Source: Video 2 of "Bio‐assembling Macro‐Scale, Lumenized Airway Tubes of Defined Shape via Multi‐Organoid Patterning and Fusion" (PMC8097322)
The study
The authors grow cystic airway organoids from adult mouse tracheal basal stem cells in Matrigel. They remove day-12 organoids from the gel, pack many of them together into multi-organoid aggregates (MOAs), culture the MOAs without a surrounding gel in a free-floating condition, and follow what the organoids do by live imaging.

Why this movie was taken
It is part of the live imaging of organoid behaviour within an MOA. It is a single greyscale panel that appears to be transmitted light, with no fluorescent marker visible; the system was a spinning-disk microscope, and the methods give a 10x objective. The floating condition is inferred from the text. No genetic modification or drug is mentioned. White arrows and boxed text in the first frame are annotations by the authors. There are 30 frames; the clock runs from 00:00:00 to 00:07:15, probably days:hours:minutes (about 15 min per frame, 7 h 15 min in all), but its format is not stated. Scale bar 50 µm.

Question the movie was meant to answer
How do the spaces between neighbouring organoids and their packing within an aggregate behave over time, if they change at all?

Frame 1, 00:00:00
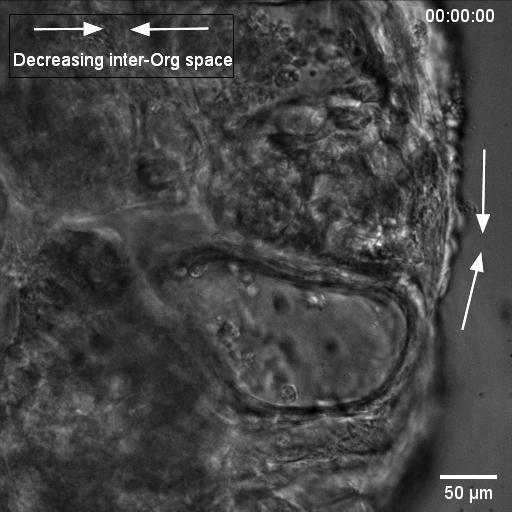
The system is a clump of mouse airway organoids, each grown from tracheal basal stem cells into a closed epithelial cyst. In Matrigel-grown airway cysts, basal cells typically face outward on the matrix, while the apical surfaces of the inner cells face a fluid-filled lumen. Tight junctions and ion transport keep that lumen inflated. Packed together without surrounding gel, neighbours probably press basal side to basal side. Cell adhesion, actomyosin tension and crawling surface cells could then draw them together, and the movie tests whether the spaces between them change.

At the start, the organoids are already touching but still separate units. One cyst near the aggregate's edge is cut through its lumen, roughly 200 µm long and 100 µm across, and its thin, continuous wall shows an intact epithelium. Rounded bodies inside are probably shed or dying cells. Its elongated shape suggests compression by neighbours, and its wall runs closely along the denser organoid above. Toward the interior, a smooth wedge where several organoids meet is probably residual inter-organoid space, holding fluid or leftover matrix. At the free margin, drawn-out cells or fibrous material appear to span the shallow notch between the two organoids. The authors' arrows predict narrowing, which one frame cannot show.

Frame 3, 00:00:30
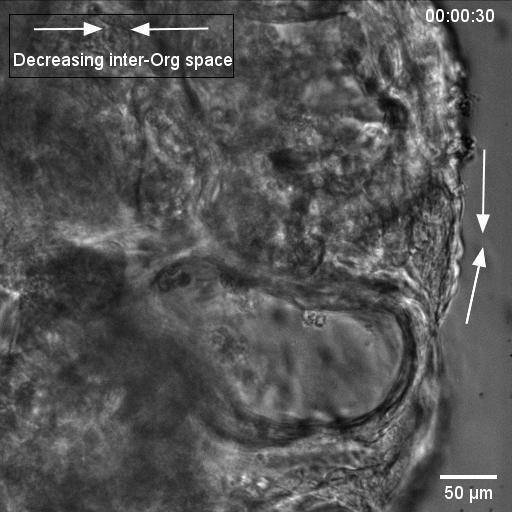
The organoids may be starting to pack more tightly, though much of this first change could come from the aggregate settling or rolling. Toward the interior, the smooth wedge between neighbours has shrunk, and the cyst's inner end now lies close to the bright seam where they meet. Most of this happened in the first 15 minutes, when the dense organoid's internal texture and several bodies in the cyst lumen also went out of focus, so a different optical plane could account for part of it. The next 15 minutes added little.

The cyst itself stays inflated: its lumen has shifted about 15 µm away from the dense organoid's centre, but its short axis is nearly unchanged, so the epithelial barrier probably still holds. At the free margin, elongated cells or fibres now converge clearly on the notch between the two organoids. They could carry contractile tension across the junction, but neither pulling nor notch closure is evident yet.

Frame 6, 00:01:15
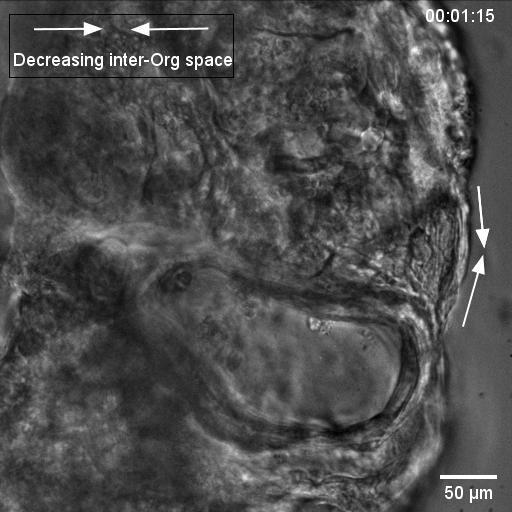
The organoids are moving along the aggregate's free margin more as a unit than toward each other. The dense organoid's dark lower border has advanced about 7–10 µm toward the cyst, but the notch on the cyst side shifted by a similar amount, so the cell-rich wedge between them stays close to 120 µm long. The wedge's outer surface has gone from beaded to smooth, with long strands running parallel to it and past the notch onto the cyst, and the indentation above it is shallower. That fits a surface layer under tension, perhaps generated by actomyosin in elongated cells joined by adhesions, which would reduce exposed surface before the neighbours themselves close up. Cell spreading over the groove is an alternative. The dense organoid's interior is again in a different focus, so the small distances are uncertain.

Toward the interior, the former wedge has not reopened, which favours real closure there without proving it. The cyst wall facing the dense organoid has come inward by about 7 µm while the opposite wall stayed in place, so the cyst may be starting to bear load, but its lumen remains wide and smooth-walled and the two organoids remain separate.

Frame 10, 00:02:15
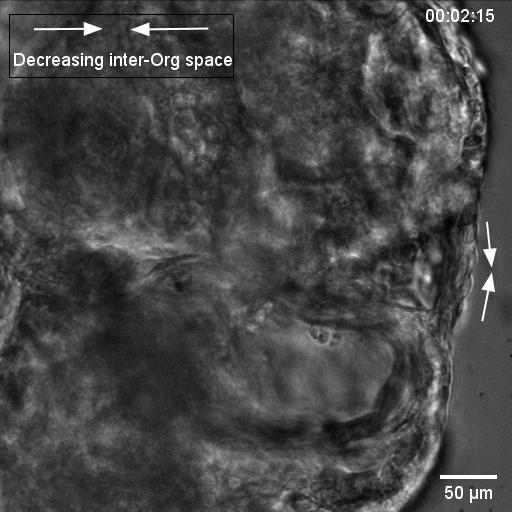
The aggregate now compacts along its free margin, and the dense organoid appears to press on its neighbour. Its lower border moved about 20 µm toward the cyst, mainly in the last 30 minutes, while the cyst-side notch moved less than 10 µm the same way, so the cell-rich wedge between them shortened by about 10–15 µm, to a little over 100 µm. The notch has shifted outward, leaving a slightly smoother outline. Long strands still run along the wedge, and small rounded cells stud its surface. This suggests that surface cells under tension are rounding the aggregate, probably through actomyosin contraction and new cell–cell adhesion, though rolling or spreading of the dense organoid could look similar.

The cyst's lumen is becoming narrower: while both walls were still sharp at 00:02:00, the wall facing the dense organoid had moved inward by about 10 µm and the opposite wall had not moved, leaving an opening near 80 µm. The abrupt blurring after that is a change in optical plane and does not show collapse, and it also makes part of the wedge's last shortening uncertain. A looped boundary now lies inside the dense organoid, perhaps a folded wall or a second cyst, so this "organoid" may not be a single unit. No fusion is visible.

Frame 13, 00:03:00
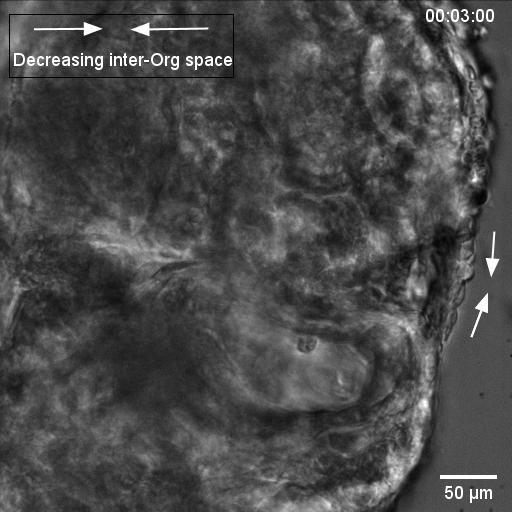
The cyst side of the aggregate is now drawing inward, but the space between the organoids did not clearly narrow. The cyst's outer edge receded by about 10–15 µm while the dense organoid's edge bulged outward by about 5 µm. Because the two edges moved in opposite directions, this is tissue movement rather than drift of the whole view. The dense organoid's lower border moved roughly 10 µm along the margin, and the tapering end of the surface layer appears to have moved a similar distance farther along the cyst, leaving the wedge about 100 µm long. This fits pulling by a contractile surface layer, or a layer that is still spreading over its neighbour; slow rolling of the aggregate remains possible.

Cells covering the wedge now protrude as a scalloped row. They probably rounded as their cortex contracted or as the surface layer shortened and buckled; loosening or shedding is also possible.

The cyst's lumen looks smaller and its wall thicker. Most of this came in the last 15 minutes, just as rounded luminal bodies came into focus, so a different section contributes, but it adds to a slower inward movement of the cyst's outer end. The lumen remains enclosed, with no fusion visible.

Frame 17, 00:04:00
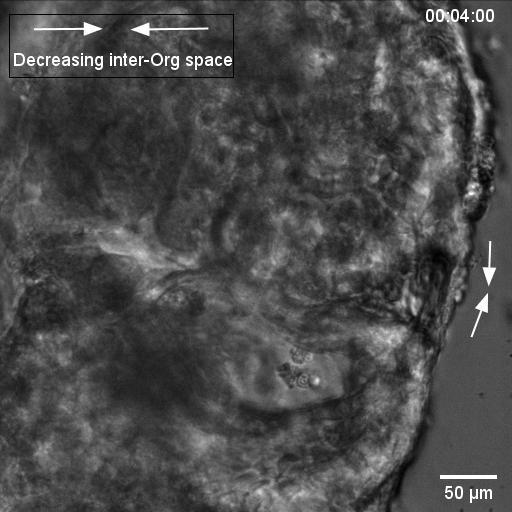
The dense organoid is advancing over the wedge again, and the space at the free margin resumes narrowing. Its dark lower border moved roughly 15 µm toward the cyst, mostly in the last half hour, while the cyst-side notch stayed nearly in place, so the wedge shortened from about 100 to 80 µm. A clump of rounded surface cells above the wedge advanced about 15 µm the same way, and the cyst's outer edge receded by up to 5 µm. This one-sided approach fits surface tension or contractility rounding the aggregate, although rolling remains possible. The scalloped cells over the wedge are now less prominent, making sustained loosening less likely.

The cyst is probably being squeezed. At 00:03:15 its walls were sharp again, yet the lumen was only about 60 µm across toward its outer end, against about 80 µm at 00:02:00, so loss of focus alone cannot explain the narrowing; an oblique section still could contribute. Its outer end has since moved another 10 µm or so inward, and the tissue between lumen and margin is thicker. More rounded bodies, probably shed or dying cells, are now visible inside. The lumen remains enclosed, with no fusion visible.

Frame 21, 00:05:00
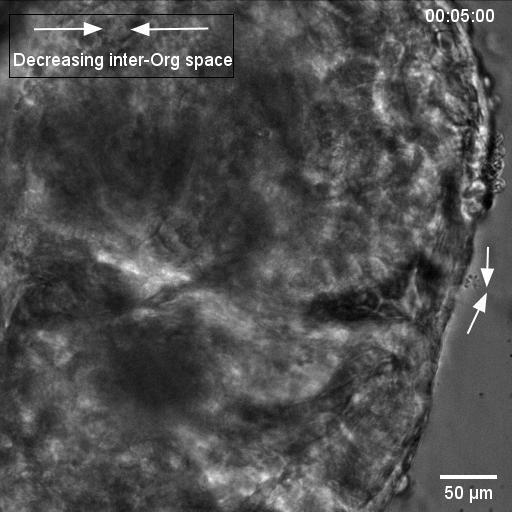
The aggregate's surface is smoothing over the junction: the shallow notch between the dense organoid and the cyst has nearly flattened, and the scalloped cells have given way to a straight sheet of fine strands running along the margin. The clump of rounded surface cells upstream has stopped advancing, so spreading or tension within this thin layer probably did the smoothing. In another movie of this study an organoid extends just such a cell envelope over a neighbour it has touched. A few small particles lie just outside the sheet, possibly shed material.

Beneath the sheet, a dark cleft tapers inward for about 120 µm, crossed by thin, branching cell processes or fibres. It is the same space as the wedge, because a pale strand bundle that stood in the wedge still stands at the cleft's outer end; its inner part became clear over the last 30 minutes as focus changed, so that part was more likely revealed than newly opened. The surface can thus seal while space persists below.

Toward the interior, the bright seam shifted about 10 µm toward the cyst and looks thinner, consistent with tighter packing or rolling. The cyst lumen is now a small, hazy pocket roughly 50–60 µm across, still bounded by its curved far wall.

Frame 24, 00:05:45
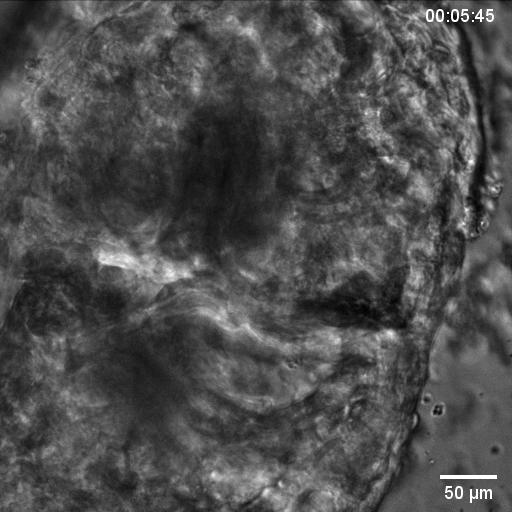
The surface layer moves again over the junction while the space beneath it shrinks at its outer end. The rounded cell clump on the dense organoid, which had paused, slid about 10–15 µm toward the cyst. Over the first 30 minutes, the dark cleft drew back from the free margin, leaving it nearer 100 than 120 µm long, and the tissue capping it thickened. Cells probably moved into the gap or were gathered there by tension in the surface layer. The cyst side also receded by 5–10 µm, and the far margin of the dense lobe came into the field, moving about 15 µm inward while its near margin stayed put. Opposite sides drawing together fits compaction of the whole lobe, though slow rolling could add to it.

The optical plane then changed abruptly, so the loss of visible processes across the cleft is not evidence that they detached. The new plane also shows many blurred particles in the medium, probably shed or released cell material at another depth. Curved strands run from the interior seam toward the cleft, probably marking closely apposed organoid surfaces. A smooth curved boundary beneath them may be cyst wall, which argues against complete collapse. Fusion remains unproven.

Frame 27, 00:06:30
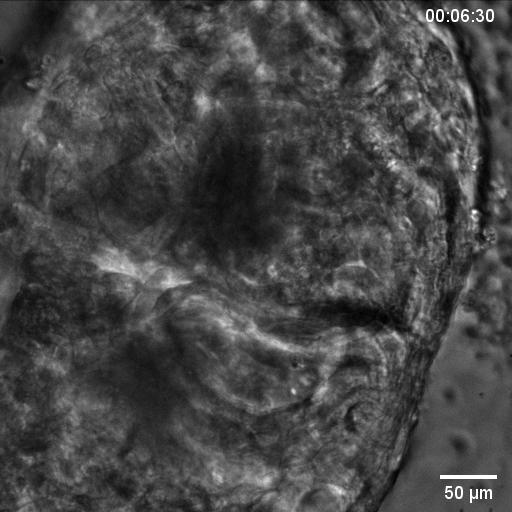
The organoids are now closing the space beneath an already continuous surface layer. The dark cleft has gone from a wedge roughly 45–50 µm deep at its capped outer end to a band about 20–30 µm across, while staying nearly 100 µm long. Most of that narrowing came in the first 15 minutes, during a focus shift, but it persisted when the cyst's curved walls came back into view, which favours real closure. The dense organoid's tissue has probably settled onto its neighbour, by adhesion between their facing surfaces, with tension in the outer layer pressing them together. The lobe's far margin moved inward by almost another 20 µm, steadily across these changes of focus, so the whole lobe is shifting toward the junction.

Fine strands now run parallel along the margin, without a break across the junction, and the outline is straighter. The rounded cell clump advanced only about 5 µm, so further sliding of the surface is not needed to explain the narrowing.

The smooth oval boundary within the cyst is clearer, about 60 µm across, and still encloses small bodies, so the lumen is probably flattened rather than lost. A narrow cleft persists, so the organoids are more closely apposed, with no fusion visible.

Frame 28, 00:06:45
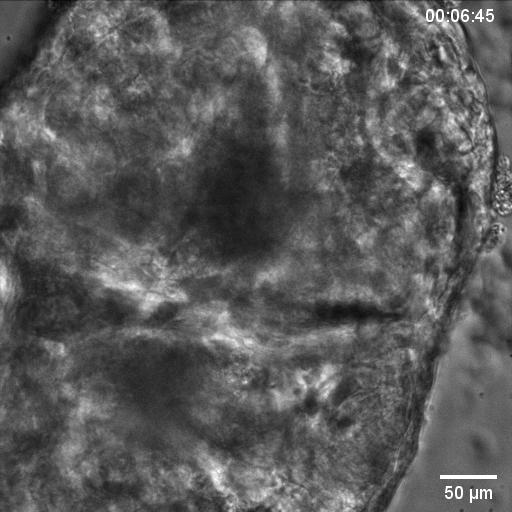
The organoids stay closely apposed beneath the unbroken surface layer, but most of this frame's change is probably a different optical section rather than 15 minutes of remodelling. Tissue texture changed everywhere at once, granular cell clusters outside the margin, probably shed or dying cells, became sharp, and the cyst's oval wall vanished, so its loss does not show collapse.

The cleft persists in this section as a straighter slit, about 75–80 µm long and 10–15 µm across. A pale, nearly continuous band runs from the interior seam along it, probably facing organoid surfaces pressed together. This fits close packing across some depth, but the slit's narrowing cannot be credited to new adhesion alone. Fine strands still cap its outer end.

The margin lies 5–15 µm farther out, from sectioning, spreading or rolling, while the lobe's far margin paused in its inward movement. No fusion is visible.

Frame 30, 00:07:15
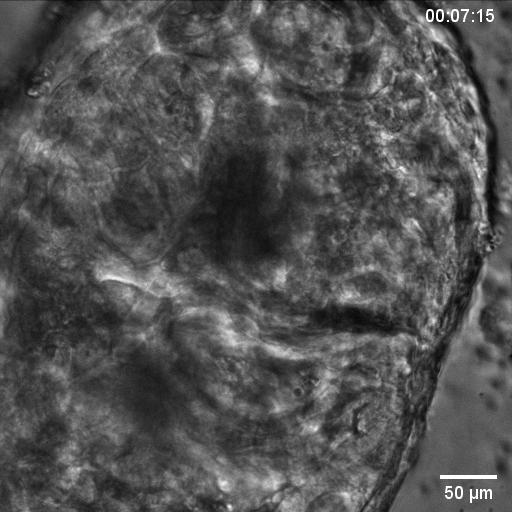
The organoids end the movie tightly packed under a continuous surface layer, but a cleft still separates the two beneath it. In this last half hour the space did not visibly shrink further: it is about 15–20 µm across and 80–95 µm long, slightly larger than in the previous section. The tissue texture changed at the same time, so a different section is likelier than reopening. The cleft is nevertheless thinner than at 00:06:30. Parallel strands cross the junction unbroken along a nearly straight margin, consistent with a cohesive, perhaps contractile, surface layer holding the neighbours together, and the lobe's far margin crept inward by almost 10 µm more.

Inside the "dense organoid," several rounded outlines came into view and meet at narrow, bright seams. It is therefore probably several closely apposed cysts, and treating it as one unit was too simple.

Over 7 h, the junction smoothed, the visible spaces narrowed, and the interior seam came about 40 µm closer to the cyst's far wall, so the cyst was flattened between them. This supports compaction, although rolling and focus changes make its extent uncertain. Boundaries persist and no lumens visibly join, so close packing is supported, but fusion is not shown.

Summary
Airway organoids are closed epithelial cysts whose polarised walls hold a fluid-filled lumen. Released from gel and packed together, they can reduce exposed surface through cell–cell adhesion, cortical actomyosin tension and spreading of surface cells; in other cell types, adhesion and cortical tension set tissue surface tension (PMC10403547), but none of these was measured here. At 00:00:00 neighbours already touched, with a wedge-shaped interior space and a notch at the free margin. The interior wedge shrank by 00:00:30, although the focal plane also changed. A layer of strands already spanned the marginal wedge by 00:00:15. From 00:01:15 to 00:04:00 the wedge beneath it shortened from about 120 to 80 µm, with a pause near 00:03:00, and the neighbouring cyst's lumen narrowed. By 00:05:00 the surface over the junction was nearly flat, and the remaining space showed as a tapering cleft. Its outer end narrowed from about 50 to 20–30 µm between 00:05:45 and 00:06:30, and a thin slit persisted to 00:07:15. From about 00:05:00 the dense lobe's far margin moved some 40 µm inward. Surface cells therefore bridged the junction before the facing organoid walls closed up. The "dense organoid" is probably several cysts.

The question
The movie answers largely yes: the spaces between neighbouring organoids decrease and packing tightens. The interior wedge is largely gone by 00:00:30 and does not visibly reopen. The marginal wedge shortens by about a third by 00:04:00, and the cleft that continues it thins to 15–20 µm by 00:07:15. Over the movie the interior seam also comes about 40 µm closer to the cyst's far wall, which movement of the whole view cannot produce. Closure is incomplete, since the cleft is still 80–95 µm long at the end. Rolling and focus changes prevent a reliable rate or volume, and the authors' arrows are not independent evidence. No lumens visibly join, so fusion is not shown, and the force responsible is not identified.

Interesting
1. A surface layer spans the junction from 00:00:15 and becomes a straight, continuous sheet by 00:05:00, while a cleft persists below to 00:07:15. In another movie of this study an organoid extends a cell envelope over its neighbour, and this layer may be such an envelope, sealing and tightening the aggregate from outside. I am fairly confident in the order, but not in the contractility. Imaging F-actin, phospho-myosin and keratin 5, then adding blebbistatin or laser-cutting the strands, would test it.

2. The cyst lumen narrows gradually, from about 100 µm across at 00:00:00 to 80 at 00:02:00 and about 60 at 00:03:15, all with sharp walls; an oval of similar width remains at 00:06:30. The wall facing the dense organoid moved first, so neighbours may be squeezing the cyst, with fluid leaking out or being displaced along it. My confidence in flattening is moderate, because an oblique section could contribute. Membrane-labelled z-stacks with a luminal dye would measure volume and leakage.

3. Rounded bodies lie within the lumen, granular clusters sit on the margin, and many particles appear in the medium from 00:05:45. They could be dying cells extruded through both surfaces, perhaps under crowding; regenerating mouse tracheal epithelium extrudes apoptotic cells to restore its cell density (PMC4813333), and another movie of this study shows aggregates releasing inner cell material. Confidence is low, because the particles appeared together with a focus change. Live caspase-3 and membrane reporters, with cell tracking, would test this.

